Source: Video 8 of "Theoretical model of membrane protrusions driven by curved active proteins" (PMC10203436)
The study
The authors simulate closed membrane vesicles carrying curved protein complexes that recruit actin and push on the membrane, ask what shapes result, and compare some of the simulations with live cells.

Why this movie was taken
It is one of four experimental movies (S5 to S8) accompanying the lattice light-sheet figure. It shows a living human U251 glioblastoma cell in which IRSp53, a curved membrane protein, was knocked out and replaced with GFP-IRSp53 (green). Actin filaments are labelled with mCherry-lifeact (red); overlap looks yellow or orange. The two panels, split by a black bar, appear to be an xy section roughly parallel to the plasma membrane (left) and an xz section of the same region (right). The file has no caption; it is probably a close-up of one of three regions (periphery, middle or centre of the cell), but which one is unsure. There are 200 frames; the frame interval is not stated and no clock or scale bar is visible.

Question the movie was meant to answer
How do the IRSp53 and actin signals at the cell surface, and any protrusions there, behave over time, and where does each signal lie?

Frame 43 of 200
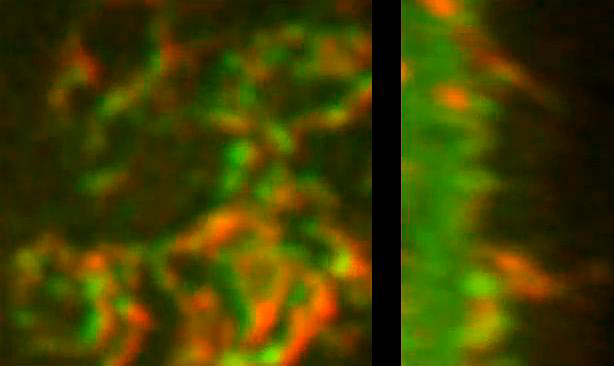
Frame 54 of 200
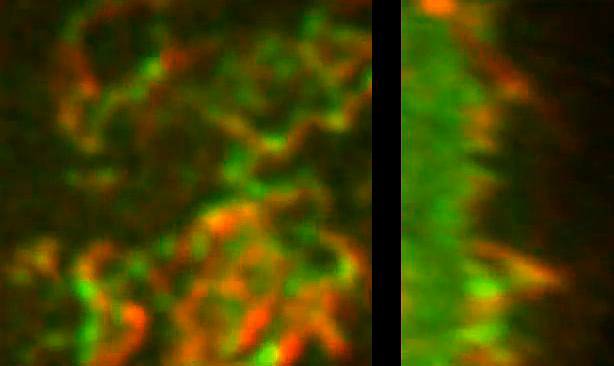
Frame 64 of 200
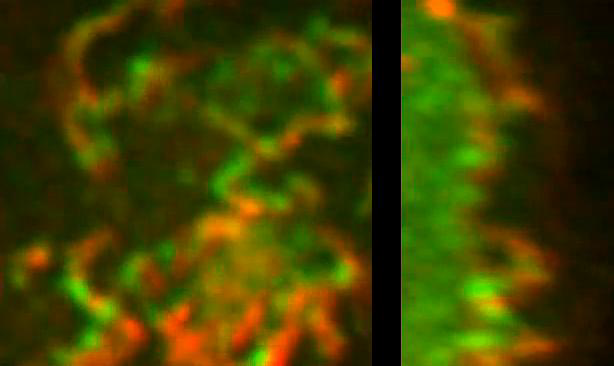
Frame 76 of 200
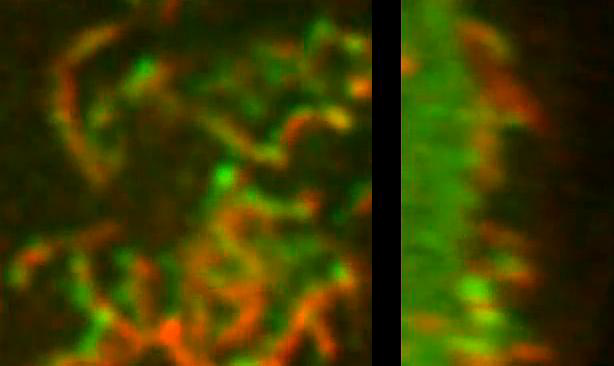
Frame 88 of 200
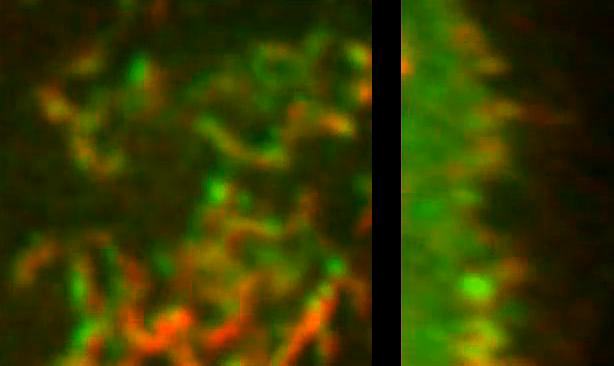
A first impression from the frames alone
IRSp53 clusters look densest when protrusion is weak, as residues or idle sites rather than only initiators. The lower IRSp53 base appears near frame 42 as the converged process above it thins. It stays compact while that process bows, blunts and disappears, and is prominent at frames 86-97 when little projects there. A second cluster, round and lying at or slightly inside the margin, is bright at frames 148-160, within or near the low point of lifeact beyond the margin. The parallel-section cluster (frames 69-99) also condenses as the lifeact spots beneath it spread. IRSp53 may fall back to a base when a shaft retracts. In models of curved proteins, clusters can also form without active pushing, so actin force might normally disperse them (inference). This complicates a simple IRSp53-first reading.

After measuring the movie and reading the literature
One IRSp53 cluster outlasts a fading protrusion
In one living cell, one compact spot of the membrane-bending protein IRSp53 stayed bright after the actin-filled protrusion beside it faded, but it had formed before most of that fading, and neither of the two movies measured shows that IRSp53 clusters in general are densest when protrusion is weak.

Two decisive tests could not be run: total protein in 3D, and acute actin inhibition. The correlation that could be tested came out against the first reader's idea in 2 of 2 movies.

IRSp53 bends membrane outward and recruits actin machinery. The first reader saw bright IRSp53 spots on a glioblastoma cell when little actin projected, and proposed that protein falls back when a shaft retracts, or that clusters condense once actin stops pushing.

The three spots are real. Only one, A, clearly outlasts a neighbouring process: it lasts from about frame 42 to 140. Fading was normalised out and GFP is unsaturated.

Timing does not fit a residue. A was at full brightness by frame 45, with lifeact beyond the margin at about 80% of its frame-40 value. Lifeact then fell about threefold by frame 90 while A stayed level and its excess GFP did not rise.

B brightened when two bodies fused at frames 141-146, with lifeact constant and low. Against my reading, B later dimmed from 2.24 to 1.68 as lifeact doubled (frames 150-175), as dispersal by force would predict, and its track correlations are weakly negative. The parallel-section spot C compacted as lifeact below became more even, as the reader said, but over its full track it goes with more lifeact, not less (rho +0.46).

Across all positions, each compared with itself over time, bright clusters coincide with more lifeact beyond the margin: z +0.52 here and +0.39 in Movie 7, both outside time-shifted nulls. Clusters injected at low lifeact turned Movie 7 clearly negative, but here only cancelled the positive score. Crosstalk may help the positive sign, so I claim only that no general negative relation is seen in these two movies. Pooled correlation was too insensitive.

The side panel projects a strip about 1 um wide, and the parallel view shows A as part of a meandering ridge that splits and turns. I prefer persistent IRSp53-rich folds that move, merge and turn edge-on. That is inference.

The paper arrows cluster A in Figure 9G, labels the region 'merging', and states that force breaks clusters in simulations, untested in cells. Nearest known: I-BAR signal left after actin withdraws (PMC2682576). What remains new is one base cluster of full-length IRSp53 in one cell. A leads the decline by about 20 frames (r=-0.80), again a single event. Interest is low.

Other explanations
1. Residue falling back from a retracting shaft (about 8%). FOR: A outlasts its process; GFP beyond the margin halves. AGAINST: A is at full brightness by frame 45 and its excess GFP does not grow during the loss. 1 event.
2. Actin force disperses clusters (about 14%). FOR: stated for the simulations; B falls from 2.24 to 1.68 as lifeact doubles; C compacts while lifeact below becomes more even, frames 56-95. AGAINST: wrong sign in 2 of 2 movies in the row-normalised test, C positive over its full track, B condensed at constant lifeact, A dissolved at frame 140 with lifeact at its lowest.
3. Cluster as a brake or sink that precedes loss of the process (about 8%). FOR: A leads by about 20 frames (r=-0.80). AGAINST: 1 event, trending series; B shows no such lag (-0.43 to -0.01).
4. Fading, saturation or display artefact (about 5%). AGAINST: normalised, unsaturated; the only brightness jump is frames 1-2. Crosstalk could contribute to the positive all-site sign. Remaining 5%: other.

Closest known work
Nearest opened: PMC2682576. GFP-I-BAR of IRSp53 with mCherry-actin in B16F1 cells: actin withdrawal leaves I-BAR-positive, actin-free segments that stay still or retract. Same: IRSp53 membrane signal outlasting actin. Left as new here: full-length IRSp53, at a base on the upper surface, in 1 cluster of 1 cell.
PMC10203436 (source, opened): merging reported; force breaks clusters in the model; no live test.
PMC8185649 (opened): WAVE forms rings without actin polymer and recruits IRSp53 to saddle curvature; differs in protein, drug and cell.
PMC6385187 (opened): IRSp53 filopodia extend and retract; cytochalasin causes retraction; no base-cluster kinetics in the passages read.
PMC11082164 (opened): BIN1 at filopodial bases, often ahead of lifeact and present through retraction; a different protein.
PMC4634128 (abstract only): IRSp53 phase separates along tubes in vitro.

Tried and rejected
Fading and saturation: excluded by normalisation. Pooled margin correlation: strong anti-correlated spike-ins reached only -0.09, so it is weak evidence. Global-threshold cluster test here: -0.35, inside null, nearly all hits from the A and B rows, uninformative. Row-normalised test kept, but in this movie injected low-lifeact clusters only cancelled the positive score without leaving the null, so Movie 7 is the stronger check. B track correlations: weakly negative, but the tracker hops between bodies at frames 90-95 and 130-140. A's half-maximum area correlates +0.52 with lifeact, which would fit compaction as actin falls; it includes neighbouring bodies. First script failed on import. Not possible here: 3D totals, actin inhibition, force-off simulation.

